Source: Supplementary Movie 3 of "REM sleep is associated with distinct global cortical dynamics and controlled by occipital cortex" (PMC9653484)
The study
The authors image calcium activity across the dorsal cortex of head-fixed, unanaesthetised mice trained to sleep under a microscope, and ask how cortical activity is organised across sleep-wake states and whether it influences state switching.

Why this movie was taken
It sets cortical activity beside other features of sleep in one recording. Thy1-GCaMP6s mice express a calcium indicator in cortical pyramidal neurons, imaged through the intact, transparent skull. Top left: calcium map of both hemispheres (fluorescence change; blue appears low, yellow high; no colour scale printed), with the brain state written above. The midline is horizontal; orientation is not labelled. Blood vessels are not masked. Top right: infrared video of one eye; these mice usually sleep with eyes open. Below: PC1 (match of each frame to the main spatial pattern from principal component analysis, probably computed from REM data), EEG theta/delta power ratio, and eye position (probably horizontal). Red dots mark current time on full-length traces. Imaged at 10 Hz, replayed at twice real time; no clock or scale bar.

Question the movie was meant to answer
How do cortical activity, EEG theta/delta ratio and eye position vary over time, and are their changes related?

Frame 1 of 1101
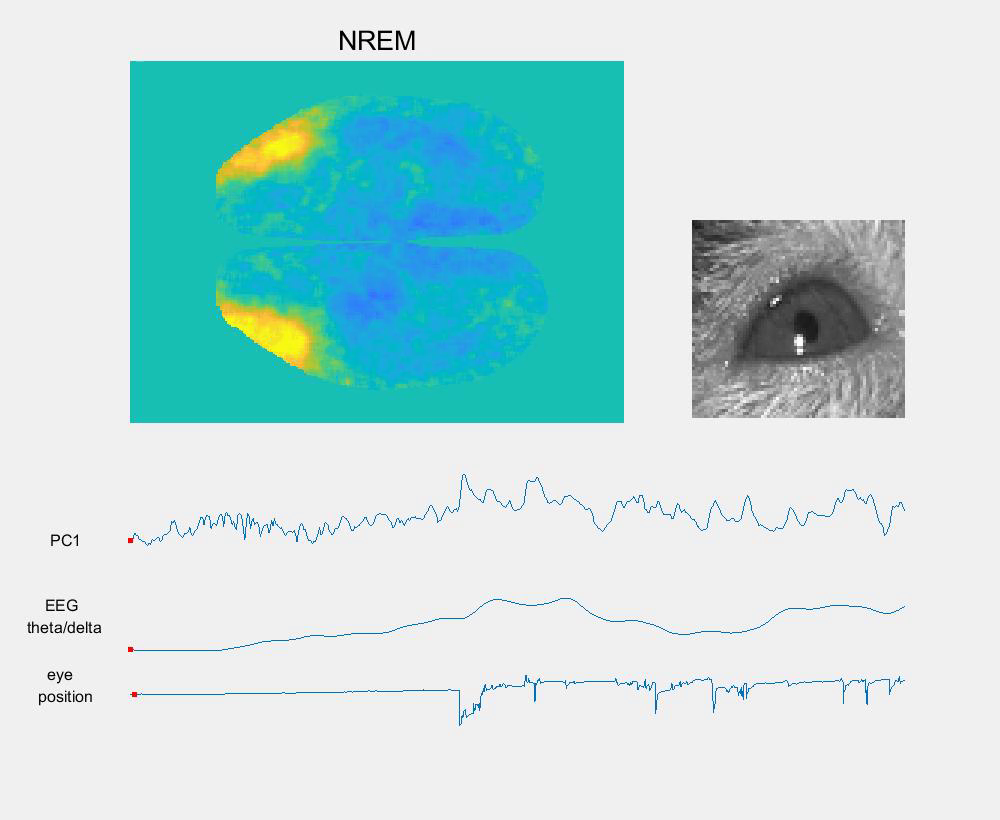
The system is the mouse's dorsal cortex working with the subcortical circuits that set brain state. Pyramidal neurons across both hemispheres express GCaMP6s, which brightens as calcium enters firing cells, so each point on the map reports pooled local activity, smoothed by the indicator's slow decay; unmasked vessels and blood-volume changes may add to it. The map averages close to zero over the cortex even with bright patches present, so a cortex-wide signal has probably been subtracted, and a "quiet" area is one below the cortical average rather than one shown to be silent. In NREM sleep, thalamocortical networks typically alternate between firing and silence, giving high EEG delta. In REM, brainstem and forebrain circuits suppress delta, hippocampal theta dominates, and the eyes move in bursts. The recording asks whether cortical pattern, EEG and eye movements shift together.

The mouse is now in NREM. Its theta/delta ratio sits at the lowest level of the trace, as expected when delta dominates, and the eye is open with a fairly small pupil and a steady position. Activity is regional rather than uniform: a lateral patch at the tapered end of each hemisphere is strongly active, while most other cortex is low, including a strip beside the midline toward the broader end. If the tapered end is anterior, as its shape suggests, the patches are probably frontal motor cortex and the quiet strip retrosplenial cortex. The near mirror symmetry points to shared input or callosal coupling. PC1 is low, so this pattern matches the main spatial mode poorly.

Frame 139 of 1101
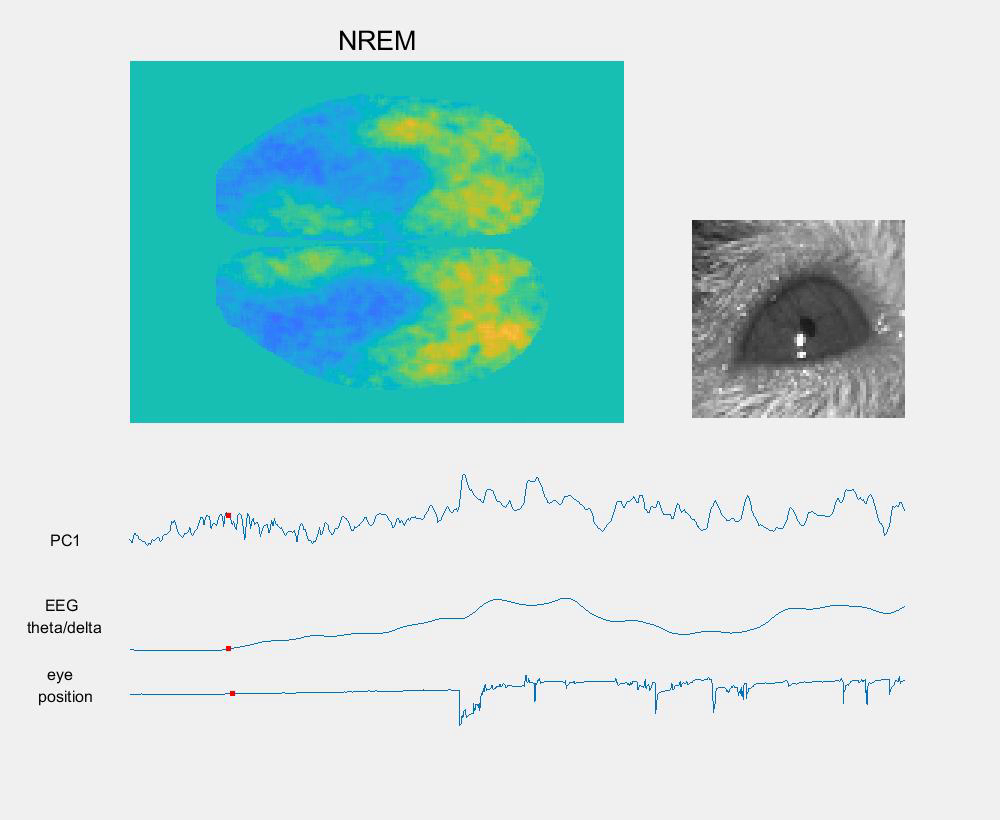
The sleeping cortex keeps passing activity between regions while staying in NREM, so one brain state contains many spatial patterns. Over about 14 s, the lead of the frontal motor areas spreads over frontal cortex and fades, and near 6 s the caudal posteromedial cortex, probably retrosplenial, is briefly active, more strongly in one hemisphere. Paired central patches (probably somatomotor cortex) then light up strongly, lateral cortex follows, more strongly in one hemisphere, and from about 10 s lateral and posterior cortex, probably visual and neighbouring sensory areas, is active on both sides. Now the broad posterior cortex is active with a medial frontal strip, while the cortex between them is below average. This is probably the slow NREM alternation of firing and silence visiting different networks. Callosal and shared thalamic input would usually pair the hemispheres, but the one-sided emphasis of some episodes shows each can also act partly alone.

PC1 jumps with the brief posteromedial episode and reaches higher values with the posterior patterns, suggesting that the main mode weights posterior cortex. Theta/delta is only beginning to lift from its floor and the eye stays still, so cortical patterns are changing without a matching eye movement. The pupil area falls by more than half within the first 10 s, consistent with rising parasympathetic tone as sleep deepens.

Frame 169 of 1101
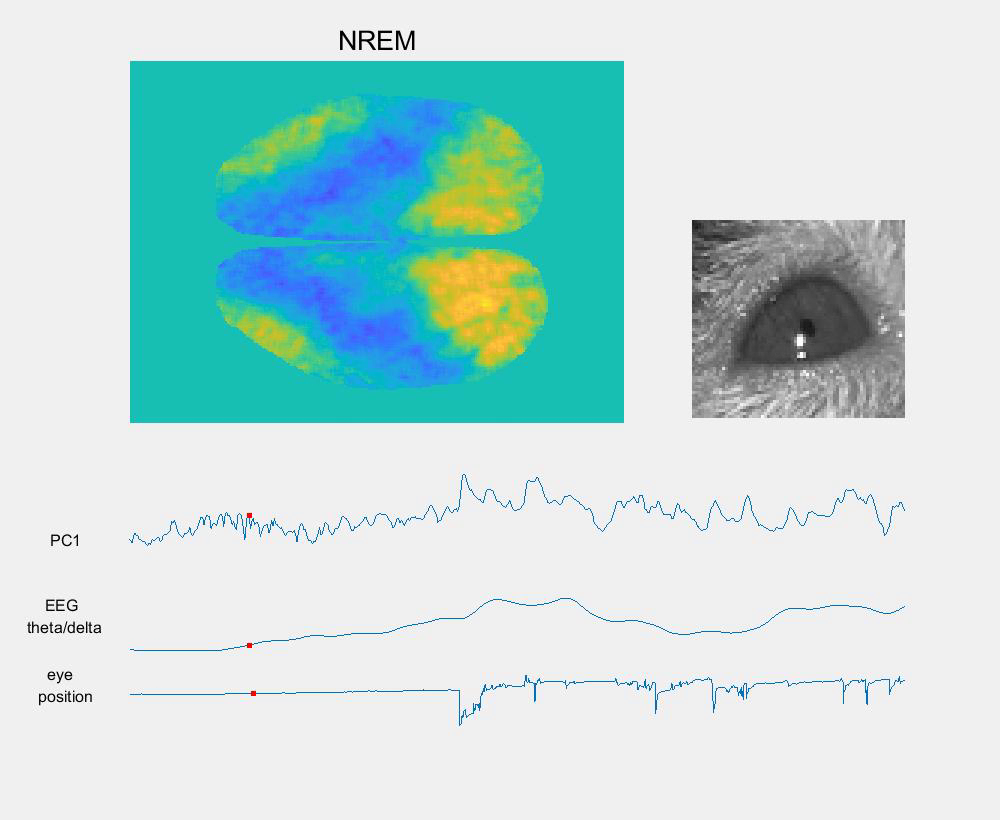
The NREM cortex swings between posterior and anterolateral activity, completing two such cycles within about 3 s. The posterior pyramidal population fades within roughly half a second, and at about 1.2 s a frontolateral band, perhaps orofacial motor cortex, peaks on both sides while posterior cortex is no longer above average. Posteromedial cortex (probably retrosplenial) then returns first and activity spreads laterally into probable visual cortex. It gives way again as a longer lateral band, probably reaching somatosensory cortex, builds in one hemisphere and then on both sides with the frontal pole, before posterior cortex becomes strongly active once more. A brief central patch, stronger in one hemisphere, is the only intervening cortex to join, so this is not clearly a wave crossing the cortex. Separate networks probably enter firing and silent periods on their own schedules, with callosal or shared thalamic input pairing the sides. Because the map shows activity relative to the cortical mean, part of this opposition may be exaggerated.

PC1 dips when posterior activity weakens and recovers when it returns, including the mainly medial phase, supporting a posterior, perhaps retrosplenial, weighting. Theta/delta only creeps upward and the eye and small pupil stay steady, so these fast switches occur without a visible state change; the smoothed EEG ratio could not follow each one.

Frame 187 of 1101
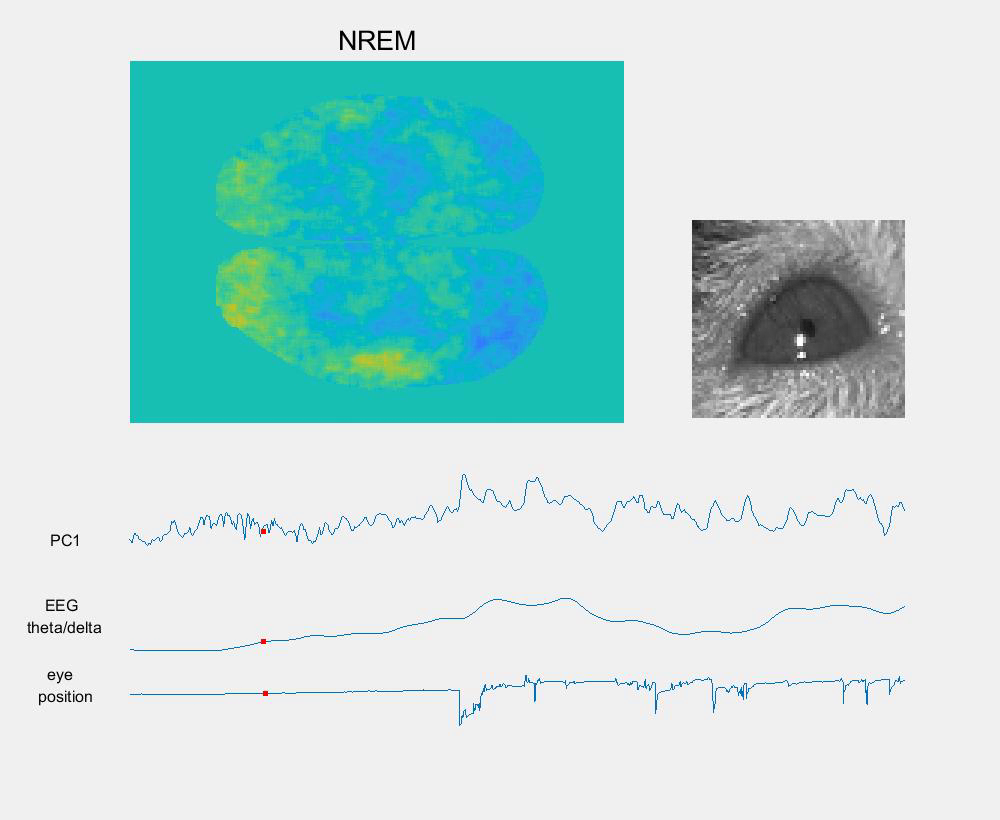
The NREM cortex shifts its balance from posterior to frontal areas in about 2 s, showing again how loosely its networks are tied while the state holds. Posterior pyramidal neurons do not simply switch off: their signal sags as the anterolateral bands peak, rebounds, then weakens. A smaller medial episode follows, probably in retrosplenial cortex, before posterior cortex drops below average on both sides. The frontal pole then becomes active on both sides, while a lateral patch, perhaps somatosensory cortex, is much stronger in one hemisphere. Local or thalamic drive can therefore probably recruit one side more than its partner.

Some posterior drops take only about 0.2 s, quick for GCaMP6s decay. With the cortex-wide signal taken out of the map, a rise elsewhere lowers the posterior value, so the see-saw is partly exaggerated and the frontal gain need not mean that posterior firing stopped.

PC1 falls as the posterior signal disappears, again supporting its posterior weighting. Theta/delta edges up and the eye and small pupil stay steady, so this reversal is not accompanied by a visible state switch.

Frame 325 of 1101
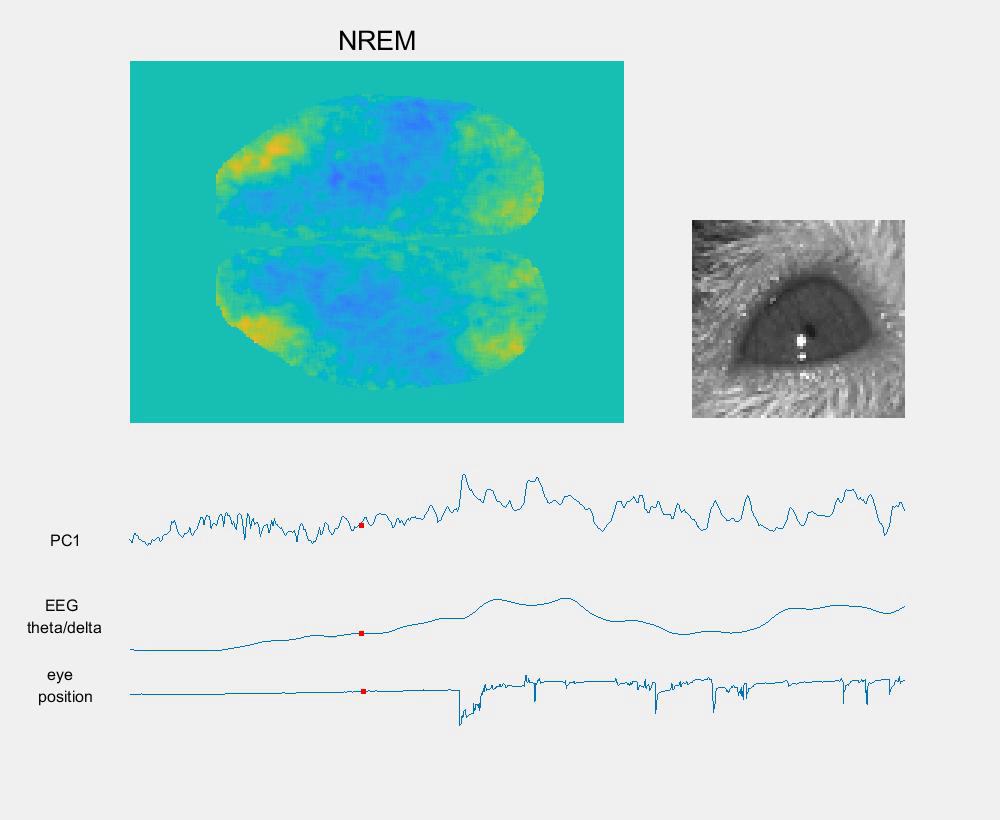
The NREM cortex recruits its posteromedial core repeatedly over about 14 s, with frontal and lateral activity in between. Posterior pyramidal neurons first become active in one hemisphere while their partners stay low, so callosal coupling does not force the sides to fire together. Activity then favours paired central areas and a frontolateral band, before a sharply confined pair of posteromedial patches, probably retrosplenial cortex, becomes strongly active near 24.5 s. Within about 1.5 s they vanish from the map as the frontal pole and lateral cortex dominate, and near 28 s they return. The adjoining lateral posterior cortex is low during both, suggesting separate recruitment, although measuring against the cortical mean deepens that contrast. The posterior activity next extends laterally, further in one hemisphere, and has weakened as both frontolateral areas activate.

PC1 rises with each posteromedial episode and is lowest during the frontal pattern between them, strengthening the retrosplenial reading. Theta/delta has crept up only slightly, and the eye and small pupil are steady, so even strong, repeated retrosplenial recruitment can occur without an immediate switch out of NREM.

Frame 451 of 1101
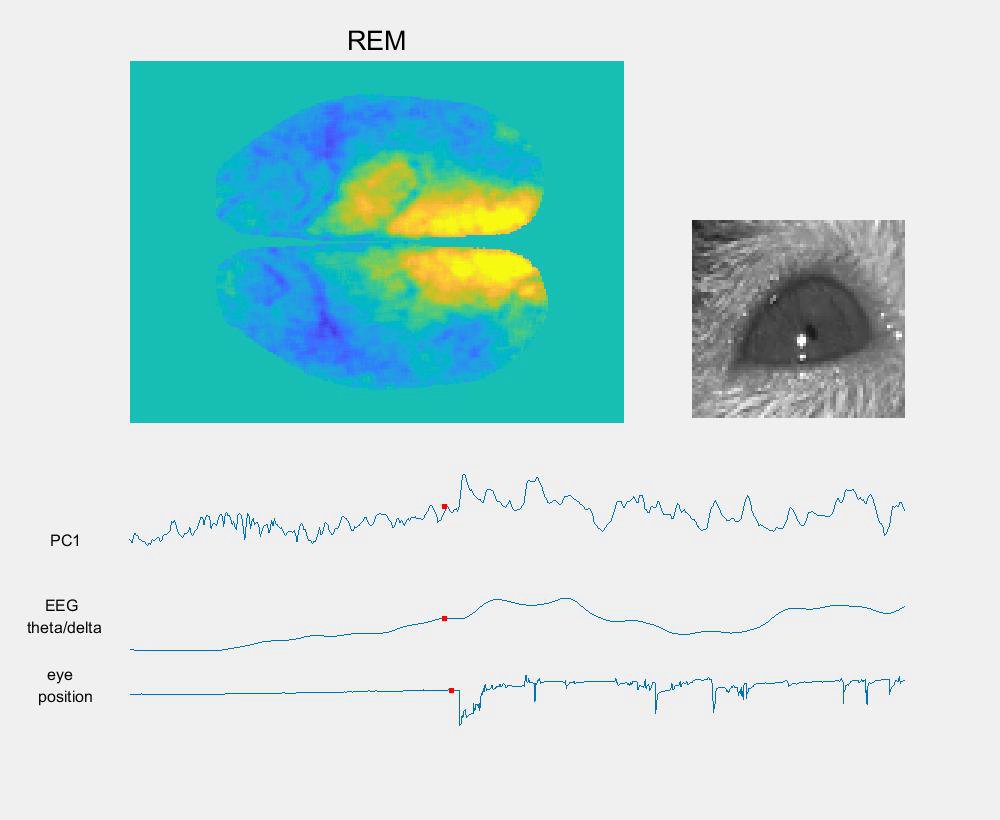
The cortex has now crossed from NREM into REM, but its activity settles into the new state in steps. Central bands, probably somatomotor cortex, are active in both hemispheres about 2 s before the switch. A posteromedial episode, stronger in one hemisphere, begins about a second before the REM label at 36 s and outlasts it, then gives way within about 2 s to weak, scattered, partly one-sided activity. Over the next 6 s, posteromedial pyramidal neurons, probably retrosplenial, build in steps: a broad one-sided return near 40 s, a stronger bilateral one near 42.5 s, a lapse near 44 s, and now their strongest signal yet, extending forward along both sides of the midline. One hemisphere adds a separate patch just anterior and lateral, which appears during the lapse.

Frontal and lateral cortex is low, partly because the map is measured against the cortical mean. The darkened curved lines look like vessels, and blood absorbing light may add to the low: mouse REM brings large, slow rises in blood volume (PMC7758068).

PC1 rises, dipping with the lapse, as expected if the main mode is retrosplenial. Theta/delta climbs, consistent with delta fading and theta growing, yet the eye stays still. Cortical REM activity therefore precedes visible eye movement here, though the smoothed EEG cannot order cortex against state switch.

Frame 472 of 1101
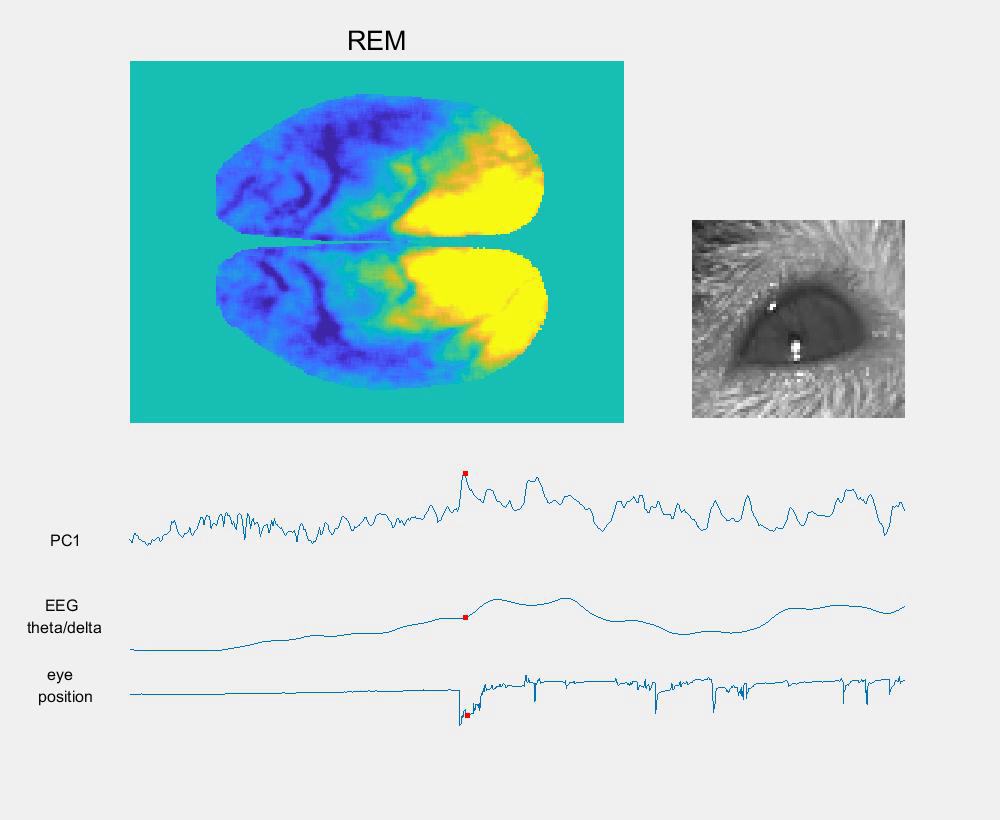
The mouse makes its first large eye movement of this REM episode, and about a second later its posterior cortex surges. The one-sided patch anterior to retrosplenial cortex fades first, while posteromedial activity dips and rebuilds. The eyelid then narrows sharply and the eye jumps toward one corner, probably as brainstem REM circuits drive the eye and facial muscles. Posteromedial activity strengthens, then within about 0.3 s becomes intense on both sides and spreads laterally, probably into visual cortex.

PC1 reaches its highest value of the recording, as expected for a REM-derived posterior mode. Theta/delta stays flat, so its smoothed value misses this event. Retrosplenial activity preceded the movement, but the surge followed it; shared brainstem drive or visual input through the open eye could explain this, and one pairing cannot decide.

Frontal signal drops steeply within the same 0.4 s, too fast for GCaMP6s decay. With the cortex-wide signal subtracted, a large posterior rise pushes other areas down, so this drop is mostly a measure of the posterior surge rather than of frontal neurons falling silent. The vessels also begin to stand out darker than the tissue around them, probably an early blood-volume response.

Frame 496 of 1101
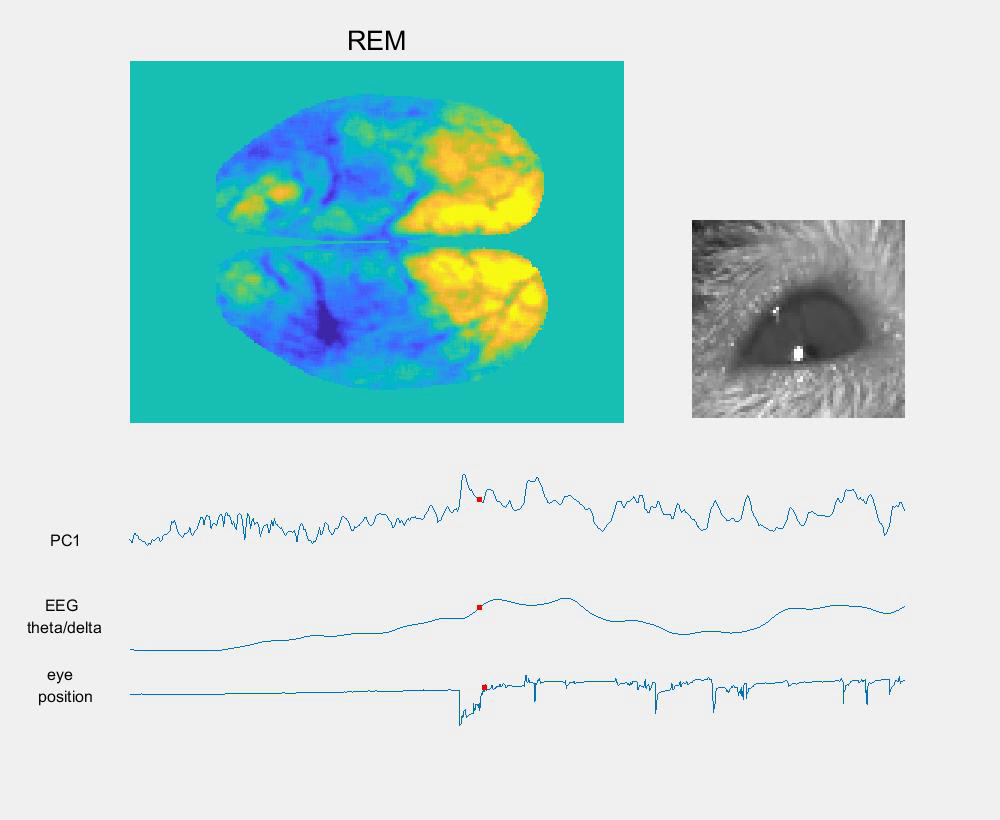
The REM cortex is relaxing from its posterior surge while frontal areas rejoin, as the eye returns from its excursion. Posterior activity fades over about 2 s, far more slowly than it rose. Part of this could be GCaMP6s decay after a brief burst, but the probable visual areas and the band just ahead of retrosplenial cortex dim most, while posteromedial cortex stays strong, so retrosplenial neurons probably keep firing.

Frontal and lateral cortex recovers from its deep low. Small paired frontal patches, perhaps secondary motor cortex, appear within about a second, then one hemisphere's strengthens sharply as the eye nears its former position. Motor cortex could be sharing a brainstem eye-movement signal, though one coincidence cannot show it, and the eye marker runs slightly ahead of the others, blurring sub-second order.

PC1 drops from its peak as posterior signal wanes and frontal signal returns. Theta/delta instead climbs, so REM EEG strengthens while the cortical mode weakens: the two are not locked moment to moment.

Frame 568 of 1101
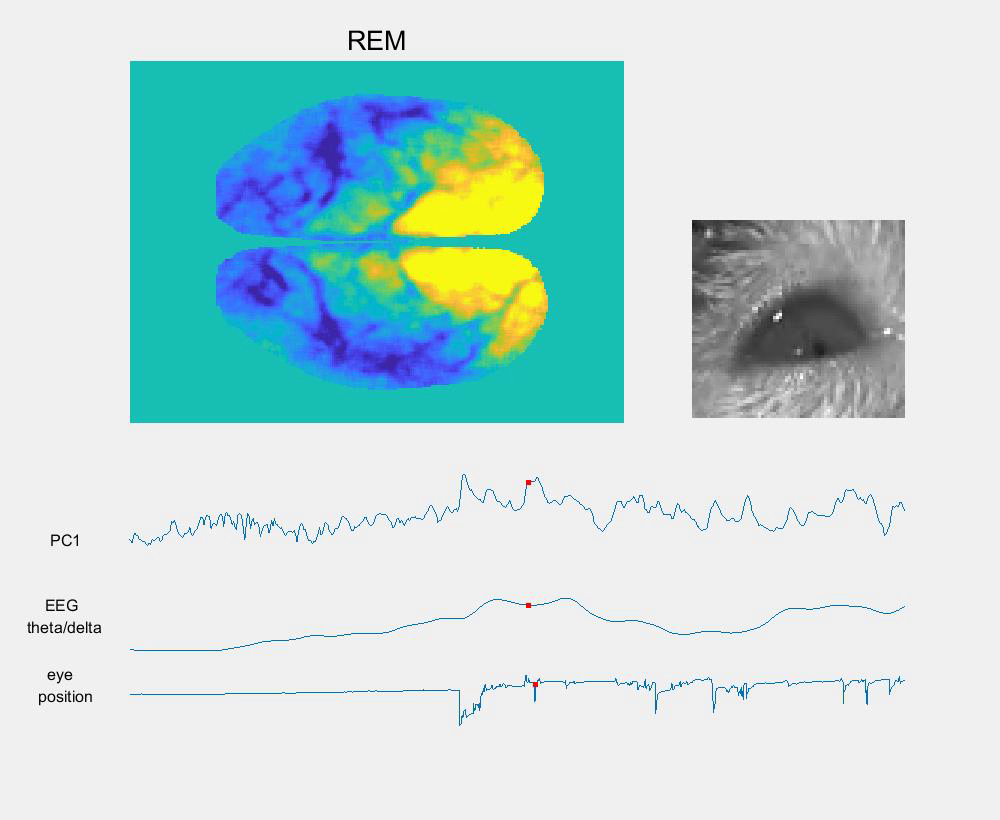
The REM cortex keeps its retrosplenial core active while neighbouring areas join and leave, then surges a second time. Over about 7 s, posteromedial pyramidal neurons never fall silent, too long for GCaMP6s decay from the first surge, so they probably keep firing. Posterior activity first rebounds, then the probable visual signal becomes patchy while paired patches just ahead, perhaps parietal or hindlimb somatosensory cortex, activate and fade. Weak frontal activity returns while the eye is fairly steady, weakening the idea that it carries an eye-movement signal. The pattern then shrinks to the midline before posterior cortex becomes intense within about 1 s, as frontal and lateral signal drops.

PC1 follows the rebound, sag and surge. The eye makes a small jump just before the surge, and the face and eyelid shift with it, a second pairing that favours shared brainstem drive. Yet this jump is far smaller than the first, so surge strength does not simply scale with eye movement. Theta/delta crests and dips slightly, again missing the surge.

